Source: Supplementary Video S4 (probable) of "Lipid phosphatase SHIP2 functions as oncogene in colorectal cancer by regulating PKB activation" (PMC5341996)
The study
The authors examine SHIP2 in patient tissue and in human colorectal cancer cell lines, using inhibitors and stable shRNA knockdown, and test its role in signalling, survival, migration and invasion.

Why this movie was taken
It belongs to a set of four comparing control (non-targeting shRNA) and SHIP2 knockdown cells in a 2D ring-barrier assay. Cells grow to a confluent layer around a circular barrier on a coated coverslip; the barrier is removed and cells can move into the open centre. The line is CACO-2 or HCT116: the main text and the supplement disagree on which videos show which. File order suggests the knockdown condition, but no label confirms it. Single panel, greyscale transmitted-light time-lapse, no fluorescent marker. One image every 12 min for 24 h (121 frames), in medium with 10% serum. No clock or scale bar.

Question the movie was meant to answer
How do the cells at the edge and within the sheet move over time relative to the open area, how far, and in what direction?

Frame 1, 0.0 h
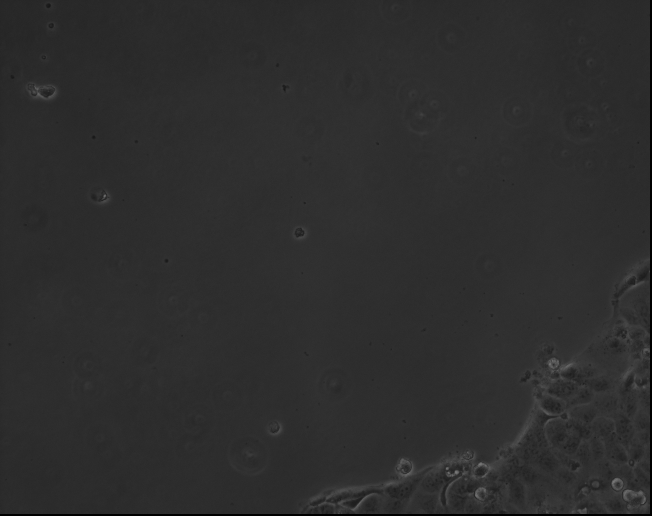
The system is a cohesive sheet of human colorectal cancer cells, CACO-2 or HCT116, that has just lost the barrier confining it. In epithelial sheets generally, adherens junctions couple neighbours mechanically. Cells facing free space polarise, push out actin-driven lamellipodia and grip the substrate through integrins, while followers are pulled along or crawl beneath their neighbours. Phosphoinositides help set that polarity: SHIP2 removes the 5-phosphate from PI(3,4,5)P3 to give PI(3,4)P2, so losing it could alter Akt signalling, protrusion and adhesion turnover. The movie tests how the sheet advances, possibly with SHIP2 depleted, though no label confirms this and one frame cannot show it.

At this moment the sheet is still largely where the barrier left it. Its cells are flat and tightly apposed, with faint boundaries, and a wide expanse of coated substrate lies open ahead. The margin is uneven: thin, spread cytoplasm borders some stretches, while elsewhere cells lie elongated along the edge and smooth concave arcs span between them, probably under contractile tension. No cell has clearly taken a leader shape. Rounded, refractile cells on and beside the sheet could be dying, detached or mitotic; the few small bodies in the gap are probably stray cells or remnants left after barrier removal.

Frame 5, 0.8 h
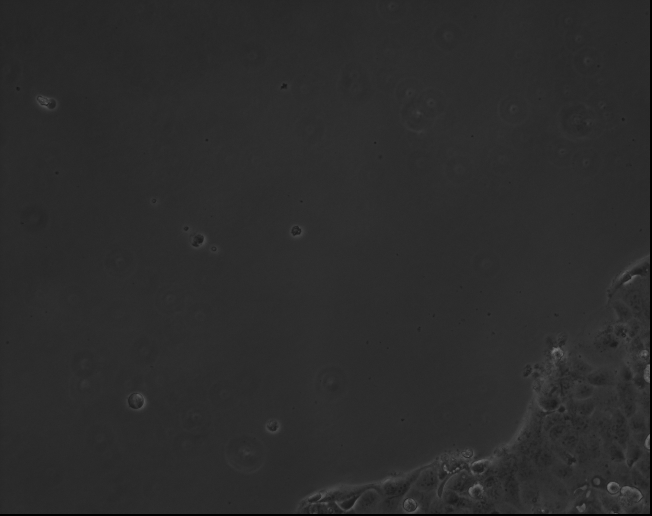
The sheet is still in the slow phase before it advances: its cells remain joined, and the margin has gained almost no ground beyond a slight shift of the whole field. The low, thin end of the margin may have crept forward slightly. The concave arc between its two shoulders persists, so that stretch probably still bears tension rather than sending out a leader.

Activity is local instead. A compact cell at the margin stretches into a flatter, elongated form, probably as it regains substrate adhesion. Just behind the shoulder, the bright borders and cleft between neighbours fade, consistent with cells flattening and closing gaps, though a focus change could contribute.

One rounded cell, initially at the edge, ends up over the sheet; its abrupt displacement suggests loose attachment rather than crawling. Several bodies in the gap jump long distances or appear anew, so they are floating, while two stay put and are probably attached. None of this measures migration.

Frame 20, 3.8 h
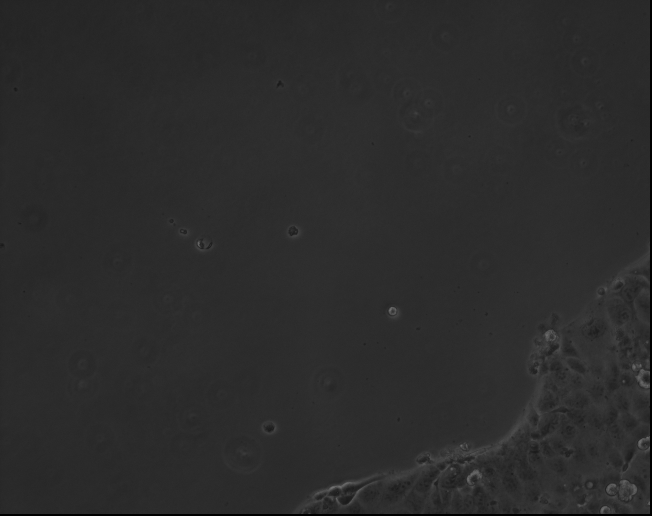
The sheet is now reorganising its edge while it begins to creep forward. The clearest gain is at the shallow bay between its upper lobe and the middle shoulder, where one broad, very thin cell already bridges the corner: its border moves outward by about a cell width and straightens by 3.8 h. Lamellipodial spreading, perhaps helped by tension along the edge, could do this; the actin itself is not visible. Behind that cell, its neighbours pull together into a thick, curved border at 1.2–1.8 h and flatten again by about 2.6 h, so the layer there contracts and recovers without opening. The refractile cell riding the shoulder shifts gradually by more than half a cell width toward the bay, consistent with transport by moving cells beneath.

On the upper lobe, the crescent-shaped marginal cell shortens into a compact body while flatter cytoplasm occupies the edge, suggesting weakened grip or extrusion. The large concave arc barely moves relative to the attached bodies in the gap. At the low end, cells become narrow and thick-edged without net gain, so the slight early creep noted there was not sustained. No leader cell has emerged, and SHIP2's contribution cannot be judged without the control.

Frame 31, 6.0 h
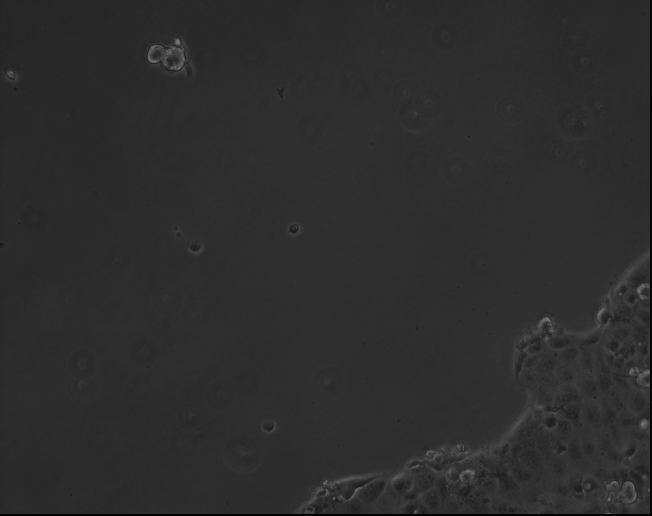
The sheet's margin recoils abruptly in one place while it spreads beside it. In the bay between upper lobe and middle shoulder, a broad, flat cell still bordered the gap at 4.8 h. By 5.2 h that border has snapped back into a deep notch, spanned by a thin strand and with a thick, angular cell at its corner. Such speed fits failed substrate adhesion under actomyosin tension better than backward crawling, though neither adhesions nor myosin are visible. The corner cells are compact at 5.6 h; by 6.0 h the lower part has flattened along a still-joined edge, probably through respreading. The bay-filling noted earlier was therefore not sustained.

On its gap-facing side, the shoulder extends thin cytoplasm from about 5.2 h, gaining perhaps half a cell width against the attached bodies, which suggests lamellipodial spreading. Low-end cells broaden with little net gain. The refractile cell on the upper lobe probably settled from suspension, and the cluster in the gap arrived abruptly; neither shows migration.

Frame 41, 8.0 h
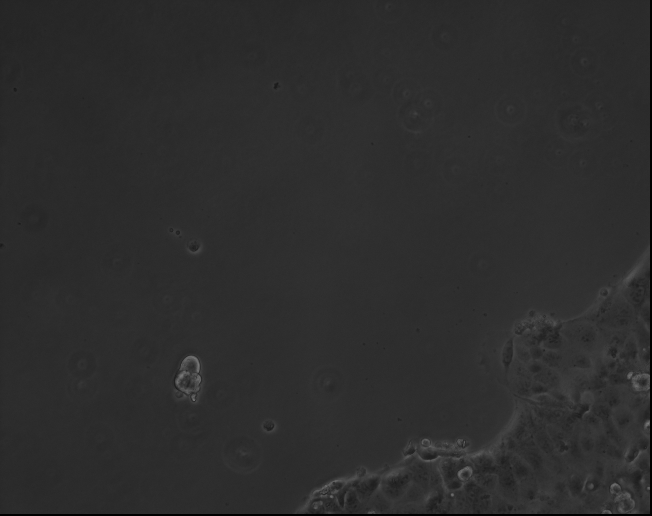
The sheet is now pushing its middle shoulder into the gap while the torn bay closes again. The shoulder's gap-facing side moves gradually outward by roughly half a cell width against the attached body that stays put, and the notch beneath it becomes shallower. A broad, very thin fringe lies ahead of it, which fits lamellipodial crawling with joined followers, though the leading marginal cell ends spindle-shaped and parallel to the edge, not pointing outward like a classic leader.

In the bay, flat cytoplasm replaces the compact corner cell and a nearly straight border spans the notch by 8.0 h. Respreading under line tension probably closes it, so the earlier recoil was a local, reversible failure.

Along the lower margin, cells contract into narrow, thick-edged forms. On the raised ledge there, these cells also move gapward by more than half a cell width, while the lowest end gains little, so contraction and advance can occur in the same cells. A round cell within the sheet is no longer distinguishable by 6.4 h; it may have respread after mitosis, but no daughters are resolved. The refractile cell on the shoulder is lost after 7.2 h, through detachment or flattening. The jumping cell cluster remains afloat.

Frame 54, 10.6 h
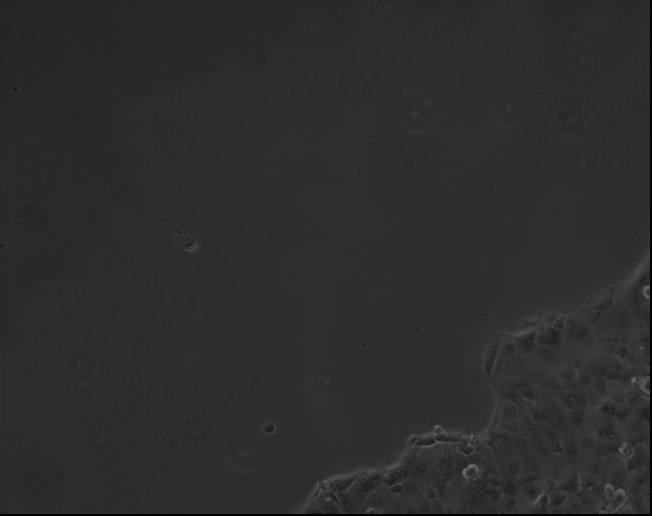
The sheet is now advancing as a joined front: the shoulder, the concave arc below it and the adjoining ledge all gain ground. Measured against the still-attached body nearest the front, the shoulder moves gradually outward by a bit more than half a cell width. A thin fringe borders its spindle-shaped marginal cell, which stays parallel to the edge. This fits a broad lamella spread by several coupled cells rather than one leader pulling.

The arc, nearly static at first, follows by a similar distance and becomes steeper, with a thin cell stretched along it at 9.8–10.2 h. Its cells are probably crawling while their junctions keep the border under tension. The ledge's narrow cells shift gapward too, but the lowest end hardly gains, so motility remains uneven. The bay stays closed, suggesting its repair has held.

Inside the sheet, a cell compacts from about 8.8 h, is round at 10.2 h and is indistinct by 10.6 h, possibly mitosis, though no daughters are resolved. The large cluster drifts away, confirming it was floating.

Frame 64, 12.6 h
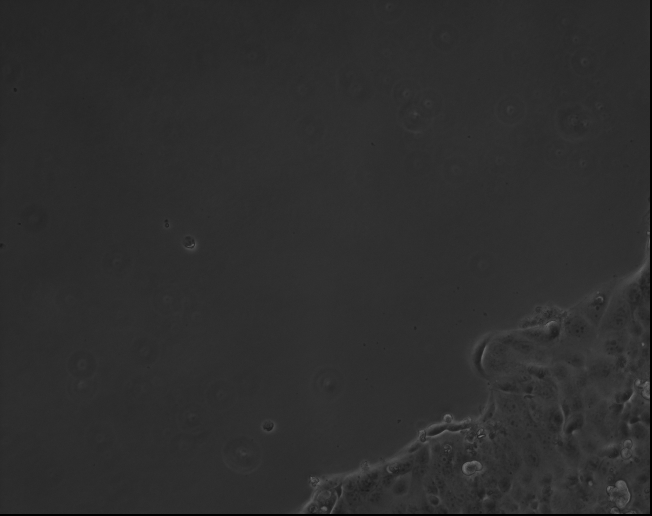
The sheet keeps creeping forward, while contraction seems to become more prominent along its edge. Measured against the attached bodies in the gap, the shoulder gains less than half a cell width and the notch beneath it follows. From about 11.6 h its spindle-shaped marginal cell bends into a crescent with a bright, thick inner border, while the cells behind lie broad and flat. The cell probably narrows and grows taller under tension along the edge, while flatter followers push or carry it outward; actomyosin is not visible, and it is still no outward-pointing leader.

On the shoulder's upper side, irregular cells merge into a smooth ridge with a bulging end by 12.2 h, probably by contraction or partial loss of grip. The ledge's narrow cell shortens while flat cytoplasm straightens the step beside it, so spreading and retraction again occur side by side.

Deeper in the sheet, bright-edged, elongated cells appear, possibly from local compression or loosened contacts. A small refractile cell there splits into two or three round lobes from 11.2 h without either lobe spreading, which resembles blebbing of a dying cell more than division. The refractile cell on the upper lobe is gone by 11.2 h, through detachment or passage out of view.

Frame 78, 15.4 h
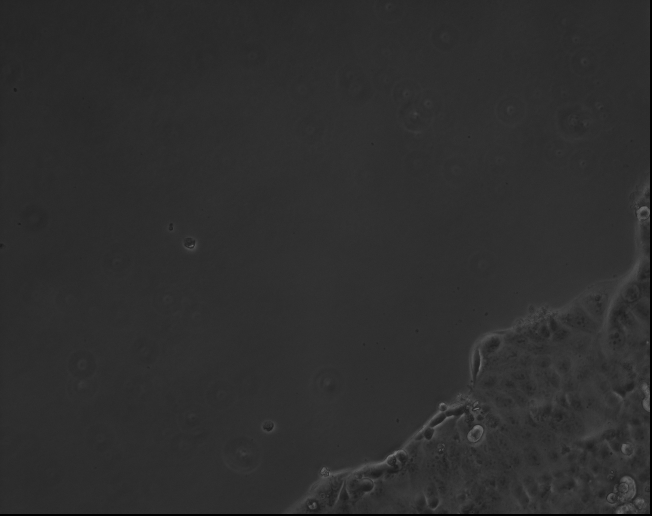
The sheet advances mainly by bringing its lagging stretches up to the shoulder. The shoulder itself gains little against the attached bodies in the gap, while the notch below it fills outward by nearly a cell width and the ledge moves gapward. A refractile cell just behind the ledge shifts the same way by well over one cell width, consistent with followers carrying it along, so motion is not confined to the front row. Crawling beneath, plus tension along the concave border, could drive this.

The crescent cell straightens and shortens into a spindle, and a compact cell appears beside it by 15.0 h, so this edge still bears no outward-pointing leader.

Below the ledge, narrow cells align into a thick continuous border by 15.0 h, then bulge into compact forms by 15.4 h, perhaps through contraction. Behind the shoulder, bright-edged ridges flatten into an even layer, suggesting that local crowding eases as cells spread. The upper lobe edges into view with a riding refractile cell. Behind the bay's thin, still intact front, the border of the next cells thickens into a curve from about 15.2 h, as it did in the first hours, so this corner seems to contract again.

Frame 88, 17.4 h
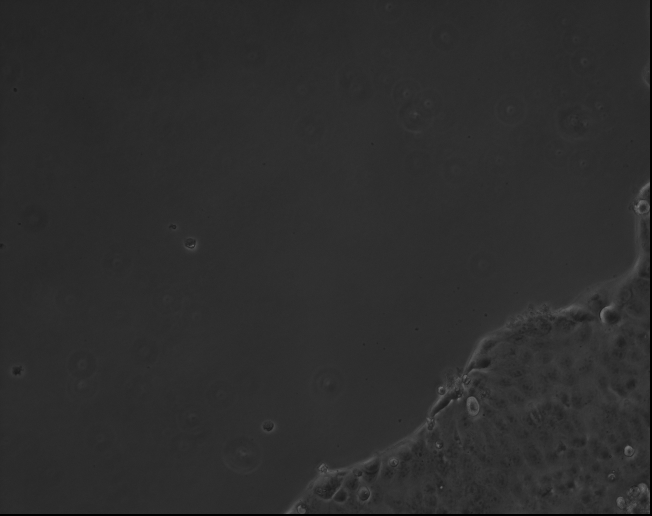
The sheet is smoothing its front, with the ledge catching up while the shoulder stalls. Against the attached bodies in the gap, the shoulder's corner holds or slips back slightly, whereas the narrow ledge cells move toward it and nearly erase the notch. The refractile cell behind them travels the same way by more than a cell width, more along the margin than into the gap. Crawling neighbours drawn by tension across the concave step could explain this. A refractile cell deeper inside hardly moves, so motion is concentrated near the edge.

The shoulder's spindle cell thins, leaving a short, inward-angled cell by 17.4 h. Behind the bay, the thick curved border contracts and rounds into a compact body by 16.8 h, probably a retracting cell or raised fold; extrusion is possible, but detachment is not seen. The bay's thin front stays intact. Along the lower margin, the bulging cells noted earlier flatten into a thin, smooth border with little net gain, suggesting that their contraction was reversible.

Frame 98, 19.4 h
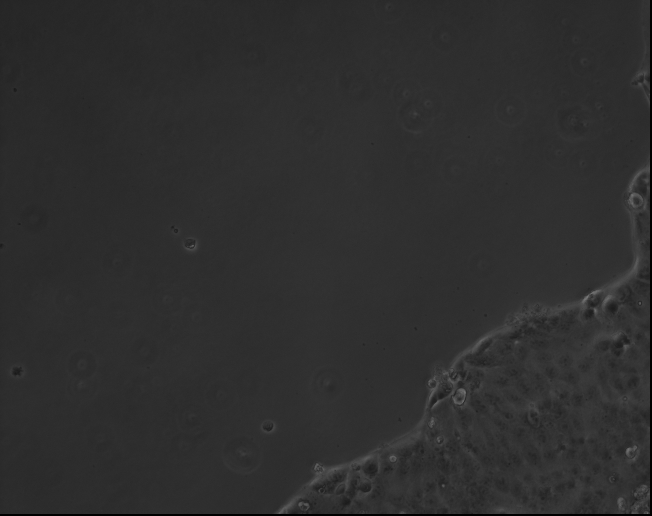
The sheet is again moving outward along much of its front, with the ledge now overtaking the stretches beside it. Against the attached bodies in the gap, its narrow cells shorten, bunch up and shift gapward, leaving a steep step to the slower margin below. The refractile cell behind them moves gradually into the gap by about half a cell width, while the one deep in the sheet stays put, so traction is probably still generated near the edge. The shoulder's flank also gains ground as a smooth, joined border, ending its stall, and the upper lobe bulges outward with its riding cell.

Behind the bay, the compact body stays round until 18.2 h, breaks into lobes at 18.4 h, and from 18.6 h is again one rounded body, no smaller than before. Beside it, the marginal cells, whose nuclei were already visible, retract and thicken from 18.6 h. The compact bodies now lying side by side are therefore probably neighbours contracting in turn, not a daughter pair. Contraction with blebbing fits at least as well as mitosis, which stays possible because chromosomes are not visible. Deeper inside, a patch of the layer darkens from about 18.8 h and heaves into an irregular cluster by 19.4 h, so a resident cell is probably contracting there.

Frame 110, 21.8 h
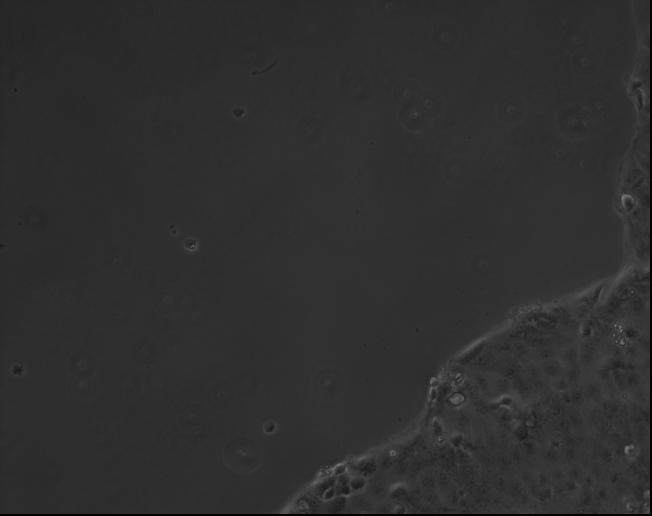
The sheet now advances mostly along its upper lobe, while the ledge slips back. The lobe's bulge spreads into flatter cytoplasm, and its riding cell and the wall of the bay move gapward by just under half a cell width. The margin above follows, so the border straightens. This fits coupled crawling under line tension. The shoulder's flank gains slightly, still edged by a smooth, parallel spindle cell, and the low end gains little.

At the ledge, the refractile cell and the debris beside it keep moving gapward until about 20.6 h, then slide back together by roughly half a cell width by 21.8 h, as the narrow marginal cell contracts into compact bodies by 21.0 h. A shared backward slide suggests that the cells beneath lost grip under tension, cancelling the ledge's latest gain.

Behind the bay, the compact bodies flatten by about 20.2 h into elongated cells aligned with the edge. They survived the contraction, but respreading alone does not make them daughters.

Deeper in, the irregular cluster breaks into a few bright bodies at 19.6 h and into small beads by about 20.2 h, and stays put. Because the layer there had first darkened and heaved, apoptotic fragmentation of a resident cell fits better than settled debris. Low-end cells also bunch up, and a few raised cells appear inside the sheet by 21.8 h; their cause is unclear.

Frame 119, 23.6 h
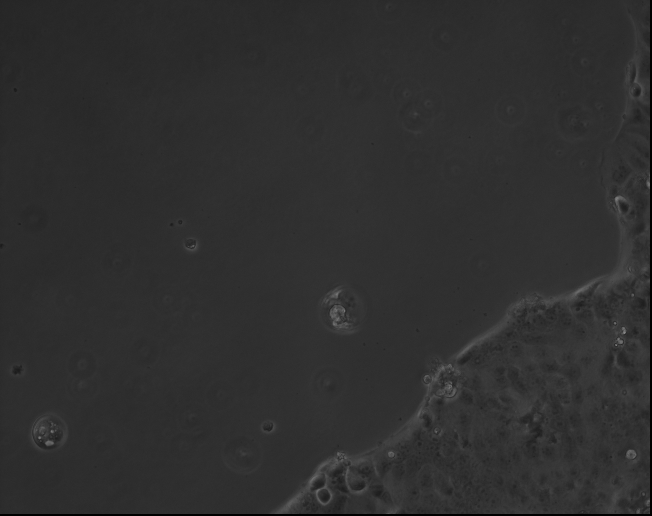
The sheet is still advancing unevenly: its upper lobe spreads while the ledge and low end change shape. From about 22.4 h, thin cytoplasm extends from the lobe ahead of its riding cell, which shifts less than half a cell width. This fits lamellipodial spreading outpacing the bodies of the joined cells behind. The shoulder's flank bulges outward by about a third of a cell width, still without a clear leader.

At the ledge, the refractile cell itself breaks up. It shrinks at 22.0 h, carries a smaller body within a pale rim at 22.2 h and buds into two or more lobes by 22.8 h, lying against the compact bodies at the margin as a beaded cluster. Apoptotic blebbing is plausible, though settled debris could contribute and no death marker is present. Low-end cells swell into rounded, thick-edged forms, perhaps by contraction or weakened adhesion, while the raised cells inside flatten only in part. The bead group deeper in the sheet becomes sparser after a floating fragment briefly joins it at 22.6 h.

Large clusters jump between frames, so they are floating. Nearly 24 h on, most of the visible gap remains open; without the control, SHIP2's effect cannot be judged.

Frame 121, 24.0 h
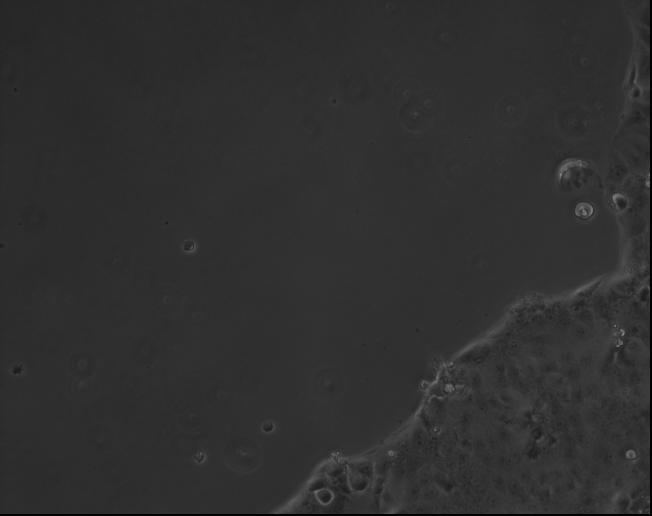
The sheet shows no further advance that can be resolved in these last 0.4 h. At its average pace, the front would move only a few hundredths of a cell width in that time, so holding still against the attached bodies does not mean that migration has stopped. The upper lobe's riding cell and thin fringe keep their places to within the same limit.

The clearest change is at the ledge, where the beaded cluster loses bulk by 24.0 h. One compact refractile body remains behind a bright, irregular border. Fragments may be dispersing from a dying cell while surviving neighbours spread or ruffle around it, but loss of settled debris would look similar, so apoptosis remains unproven. The low end's rounded, thick-edged cells persist, with a neighbour also becoming compact, so they have not respread. The clusters now beside the upper lobe arrived by floating and add nothing to its migration.

Over 24 h, this sheet moved as a joined layer but unevenly: its middle front gained about two to three and a half cell widths and its low end about one, through local spreading, contraction and repair without a sustained leader cell. Whether SHIP2 shapes that behaviour requires the matched control.

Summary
A cohesive sheet of human colorectal cancer cells spreads into space freed by a barrier. In epithelia generally, lamellipodia and integrin adhesions pull edge cells outward, junctions couple their neighbours, and contractile borders straighten gaps. The unlabelled cells here fit that scheme, but its molecules were not seen.

The covered area grows throughout, only somewhat more slowly in the first 6 h, while the place of advance moves along the front. The bay and shoulder lead first. At 5.2 h a flat cell bordering the bay recoiled into a notch, which respread by 8.0 h. From 6 to 12.6 h the shoulder, arc and ledge moved outward together; the shoulder then stalled while the arc and ledge caught up at 13–19 h, and the upper lobe led at about 19–23 h. The ledge slipped back by about half a cell width after 20.6 h. Cells behind the bay contracted and rounded at 15.2–18.4 h and respread by 20.2 h; a division is not established. One cell inside the sheet fragmented at 19.4–20.2 h and a refractile cell at the ledge broke up from 22.2 h, both suggesting death. Most of the visible gap was still open at 24.0 h.

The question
The movie answers this partly. Edge cells move outward into the gap as a joined front, unevenly and with reversals. Against the attached body in the gap, the 24 h gain is about three and a half cell widths at the concave arc, about two to two and a half at the shoulder's flank and ledge, and one to one and a half at the low end. A refractile cell riding just behind the ledge moves gapward and along the margin by nearly three cell widths (12.6–19.4 h), whereas one deeper inside hardly moves. Most interior cells cannot be tracked individually, and without a scale bar distances are only relative.

Two other movies of the set show dense cells that send out single spindle cells, while this one and one more show flat, joined sheets, so these two are probably a pair. Their look suits CACO-2 better than HCT116, which is a guess from shape. The partner sheet gained roughly half as much area again over 24 h. That would fit the supplement's statement that knockdown cells migrate less if this is the knockdown, but neither movie is labelled and each is a single field, so SHIP2's effect is not settled here.

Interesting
1. The same bay contracts and recovers three times: behind its thin border cell at 1.2–2.6 h, at the border itself at 5.0–8.0 h, and behind it again at 15.2–20.2 h. Adhesion may fail there under tension and then recover; sheets of other epithelial cells also retract when their contacts are cut, showing that they are under tension (PMC3167843). The recoils are clear; their cause is a guess. Paxillin and myosin reporters with traction microscopy, in control and knockdown sheets, would test it.

2. Spindle cells lie parallel to smooth borders (8.0, 12.6 and 24.0 h), and no lasting outward-pointing leader appears. A shared contractile cable may restrain protrusion while straightening concave stretches; such cables can close gaps in other epithelia (PMC4309897). I am confident of the shapes, less so of the cable. Actin and phospho-myosin staining, laser cutting of the border and ROCK inhibition would test it.

3. Cells round up near the bay (16.8–18.4 h) and fragment inside the sheet (19.4–20.2 h) and at the ledge (22.2–24.0 h), so turnover may also reshape the front. Confidence is moderate for death inside the sheet, low at the ledge, and low for division, because neighbours with their own nuclei account for the paired bodies. A histone reporter with a live caspase dye would identify both, and blocking proliferation would show how much advance depends on division.

